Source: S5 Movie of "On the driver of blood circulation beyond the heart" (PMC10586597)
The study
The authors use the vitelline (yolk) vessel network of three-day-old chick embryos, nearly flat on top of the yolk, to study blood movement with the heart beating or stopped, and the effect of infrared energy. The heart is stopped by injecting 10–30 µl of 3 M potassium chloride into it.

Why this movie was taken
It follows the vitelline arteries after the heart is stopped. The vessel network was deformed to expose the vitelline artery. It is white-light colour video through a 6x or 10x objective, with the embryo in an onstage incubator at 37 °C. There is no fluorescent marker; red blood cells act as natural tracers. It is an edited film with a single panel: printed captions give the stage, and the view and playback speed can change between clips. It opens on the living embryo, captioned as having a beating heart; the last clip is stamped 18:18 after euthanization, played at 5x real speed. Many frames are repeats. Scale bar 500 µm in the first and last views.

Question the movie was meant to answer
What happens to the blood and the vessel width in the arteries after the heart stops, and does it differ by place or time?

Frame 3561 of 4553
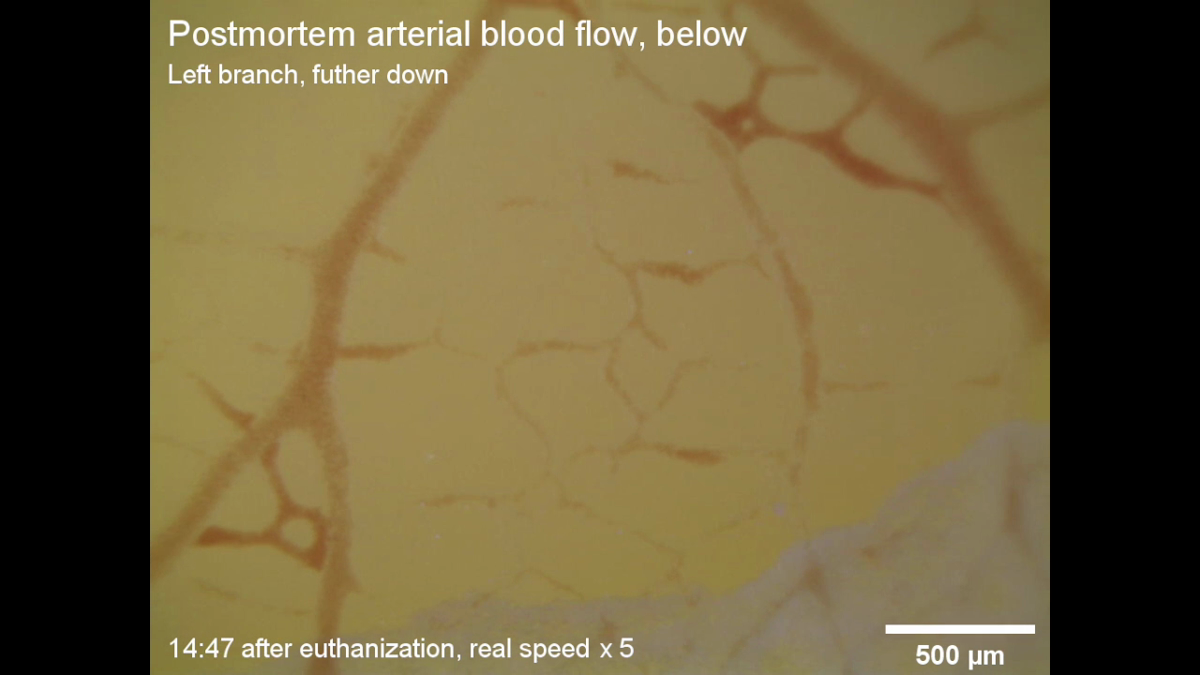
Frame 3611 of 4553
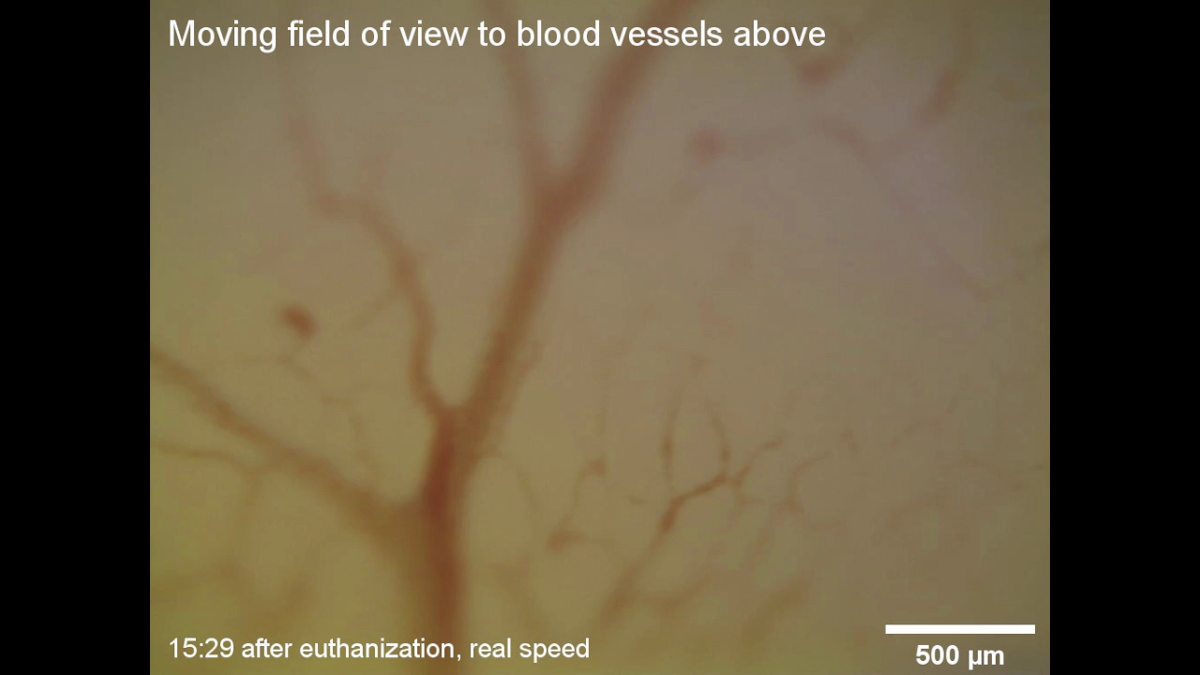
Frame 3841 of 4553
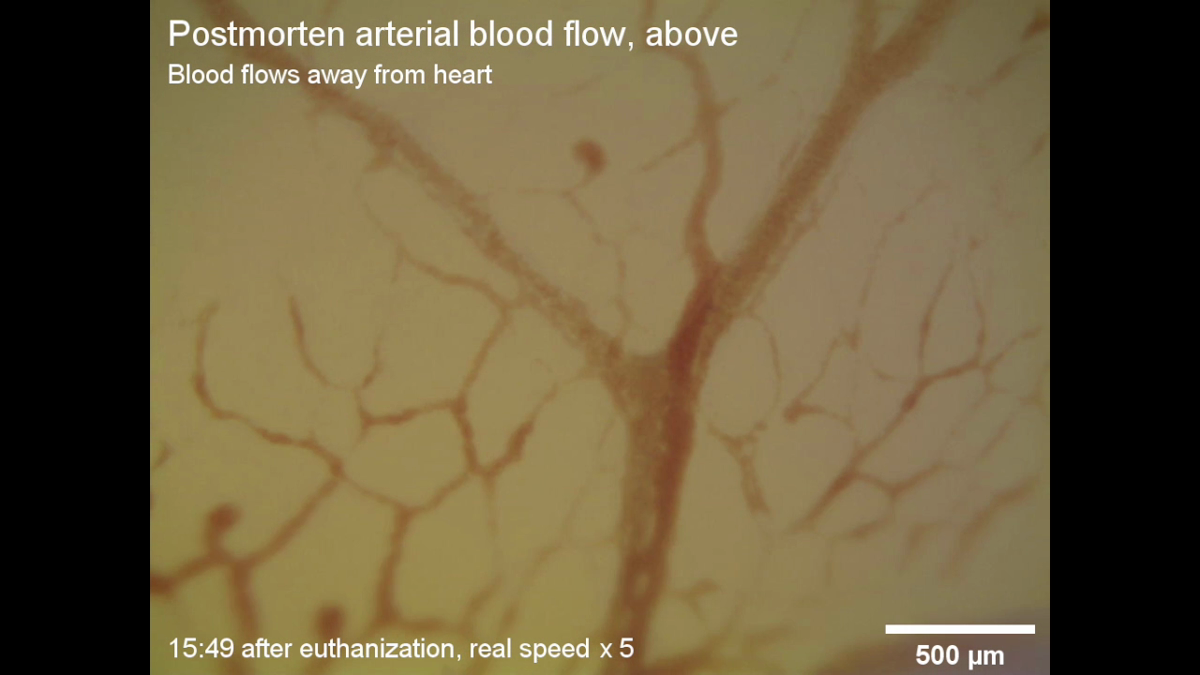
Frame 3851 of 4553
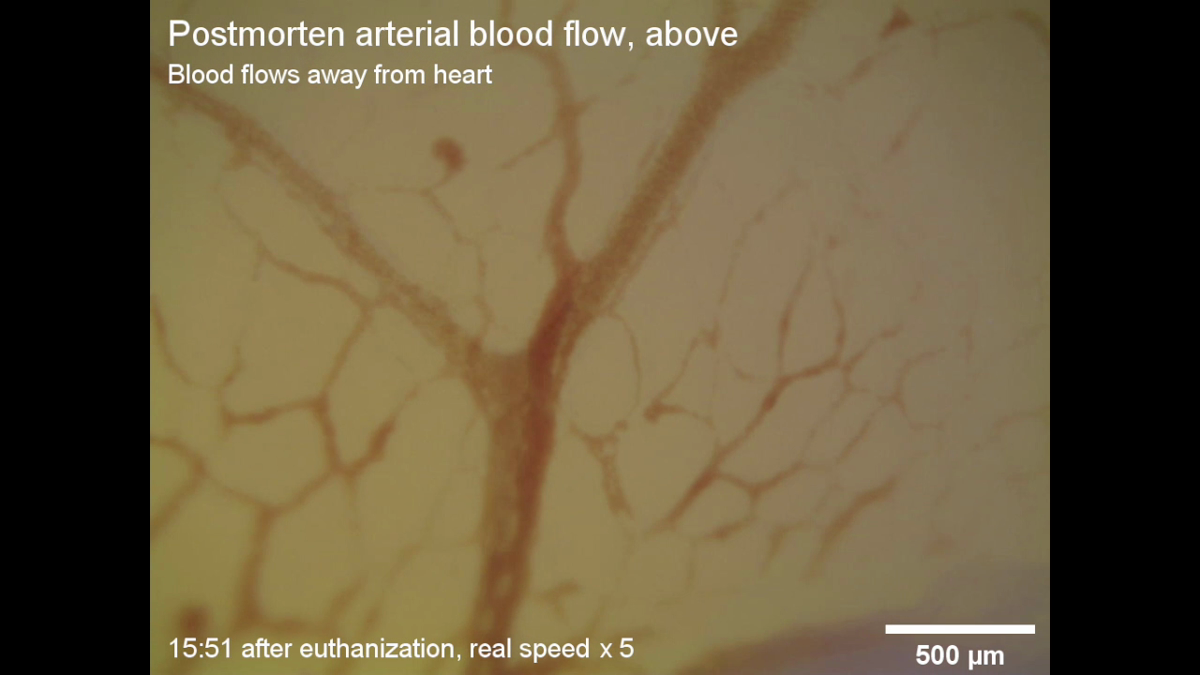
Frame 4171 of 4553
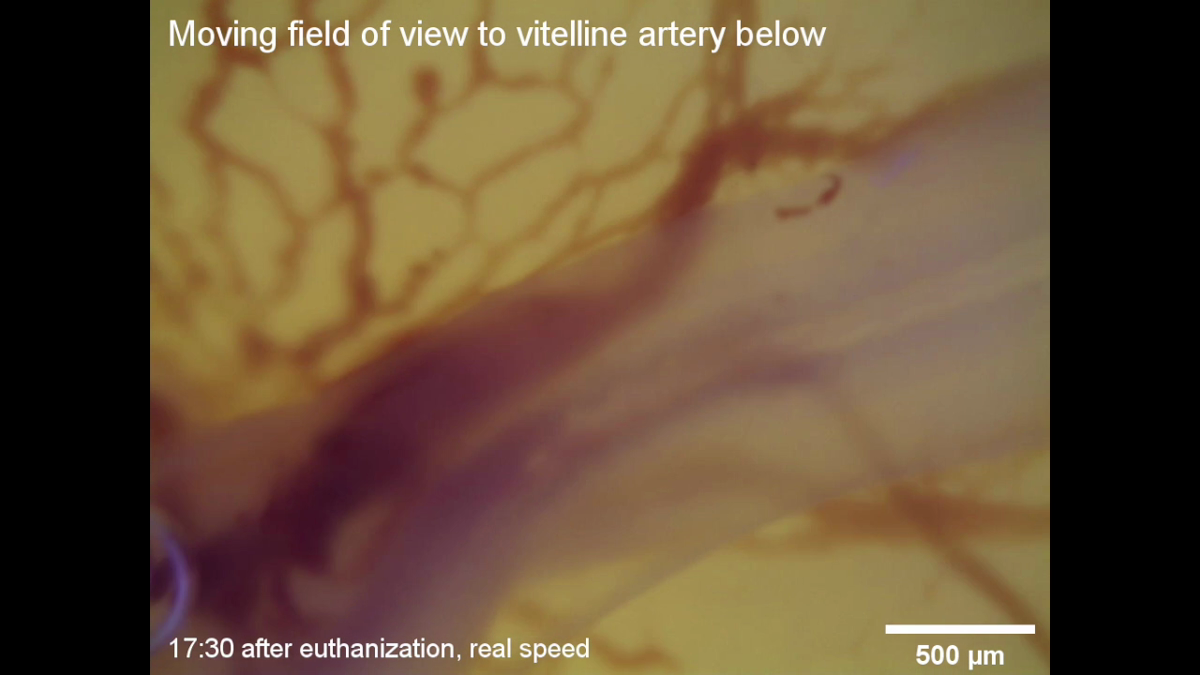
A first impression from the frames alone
The drained artery refills and flows faster, with no heartbeat. At 12–14 min the first limb is pale and thin, and its cells drift outward at only about 5–10 µm/s. When the same fork is seen again from 17:34, the trunk and limbs hold clearly more red cells. All of them run outward at about 20–30 µm/s. The stalled segments beside them are no darker, so lighting does not explain the refilling. A passive run-off of stored arterial pressure should decay, not speed up after about 15 min, and these cells arrive through the trunk from nearer the heart. The refilling happened while this territory was out of view and the stage was being moved. Settling, handling, a change in tilt, a change in illumination or warming, residual heart or body-wall contraction, or another driving force all remain possible.

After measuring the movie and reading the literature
One artery branch refills after heart arrest
In one chick embryo whose heart had been stopped, blood in a yolk-sac artery turned from creeping toward the heart to running steadily outward at 24-31 micrometres per second by 18 minutes, and one of its two main branches, which had drained, doubled its red-cell content.

What cannot be tested comes first: no record of the heart, pressure, tilt or embryo volume exists, no second arterial movie exists, and 2 min 46 s of this fork are missing. The cause is therefore inference, and everything below concerns one fork in one embryo.

After arrest, blood in these arteries first runs backward, then outward again; the paper reports this and concludes that the arteries empty. The first reader saw the fork refill and speed up.

Refilling is real in part. The left limb doubled its red-cell load between 14:05-14:30 and 18:16, in both segments and both colours. The trunk rose 35% from a late dip, but only 14% above its 12-13 min level, and the right limb near the fork rose 40%. The middle and far right limb gained nothing net (+1%, -13%), and both were paler at 17:34 than before the gap. In the artery seen elsewhere at 15:51-16:33, red-cell load fell rather than rose. So 'trunk and both limbs' is too wide. Stalled segments kept their darkness, so lighting is not responsible. Loading continued in the last clip in five of six segments.

Speeding up is real in 3 of 3 vessels. The right limb moved from -2.5 um/s through zero at about 12:50 to +3.3 by 14:00; the weak estimate near 14:10 is +8. At 17:51-18:16 the limbs ran at about 24 and the trunk at 31 um/s, slowing slightly in the right limb. Stalled segments read zero. The left limb before the gap is poorly measured. The turn began before the 14:43 move, so the gap alone did not start it. But the view was slipping by micrometres while the flow turned, so disturbance stays a serious rival.

Refilling needs no special force if outward flow exists: early reversal left dense blood in the trunk (Fig 4 shows a dense stream in this fork at 150 s), and it can be carried back. Why the outward flow grows is open. A slow shift of pressure between embryo and periphery is my best account. Pig data show that pressures after arrest need not settle smoothly (PMC12495131), though with the opposite gradient. A restarted heart is not excluded.

S1 and S2 veins also drain and darken again, but there flow slows; they are not repeats.

New here is the left-limb refill and the arterial speed curve, absent from the text, figures viewed and referee files read. It qualifies 'the arteries empty' for this fork at 18 min. It is not evidence for a new driver.

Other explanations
A. Stage move, handling or tilt. For: most OD gain and much of the speed gain happened unseen at 14:47-17:33; small slippage at 12:15-14:00 overlaps the onset. Against: right-limb backward flow was already easing (-2.5 to -1.7 um/s) by 11:54-12:22, before the 12:15-12:40 slip was complete, and the sign change preceded the 14:43 move. Sole cause about 20%; contributor about 40%.
B. Lighting, focus, display. Against: stalled segments unchanged, local background, two colours agree, right limb moves the opposite way. Under 5%.
C. Aliasing. For: frames kept every 4 s then 1.4 s, with similar pixel shifts; left limb before the gap is weak. Against: right displacement grows smoothly -3 to 13 px; right lag 2 doubles lag 1 in the last clips. Trend under 5%.
D. Restarted slow heartbeat. Against: steady displacements. For: beats faster than 1.4 s would be averaged, and the real-time test failed. About 15%.
E. Infrared-driven vessel-surface flow (authors). Fig 5 shows infrared speeding venous flow in six embryos, with delay, so warming is a possible modifier. No infrared change is stated for this movie, and they predict emptying. About 5-10%.
F. Pure decaying run-off: does not by itself give sign change and growth. Run-off through unequal beds that drain at different rates could, and is included in the best explanation.

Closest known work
PMC10586597 (source, opened): same movie. Same: no-heartbeat flow, early reversal, later outward flow. Left as new: partial left-limb refill and growth in arterial speed at 13-18 min; it says arteries empty.
PMC12495131 (opened at passages): pigs, arterial and venous pressures for 10 min after arrest. After ventricular fibrillation pressures do not simply settle: they rise to a maximum near 300 s and a venous-over-arterial gradient of about 5 mm Hg persists; after pentobarbital they equalise in 30 s. Same idea: pressure after arrest need not decay monotonically, and arrest method matters. Differs: gradient is opposite to outward arterial flow, reflex-dependent, no vessel imaging or refill.
PMC4898356, PMC12644377, PMC5208984: listings only, not opened; no claim rests on them.
Five searches found no closer case; older chick literature was not reachable.

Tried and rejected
Arteries 'above' at 15:51-16:33: no usable speed (zero from static texture; right branch cc about 0.1 or less); integrated OD of the right branch there FELL from 23 to 18 um, and left was unmeasurable. This is against general arterial refilling at that time. 
14:43-14:47: right about 12-18 um/s from 3 frames; left shifts inconsistent (6, 18, -17 px). 
Real-time 17:34: 4 frames, inconsistent, no pulsation test possible. 
Short-window 14:01-14:30 speeds gave spurious and even negative peaks (trunk -12.6, left lower -7.1 um/s). Left lower also gave -21.7 peaks at cc 0.08. 
Trunk and left-upper lag 2 in the late clips gave off-values in some cases. 
OD before 3 min: registration failed. S1/S2 early speeds: correlation too low.

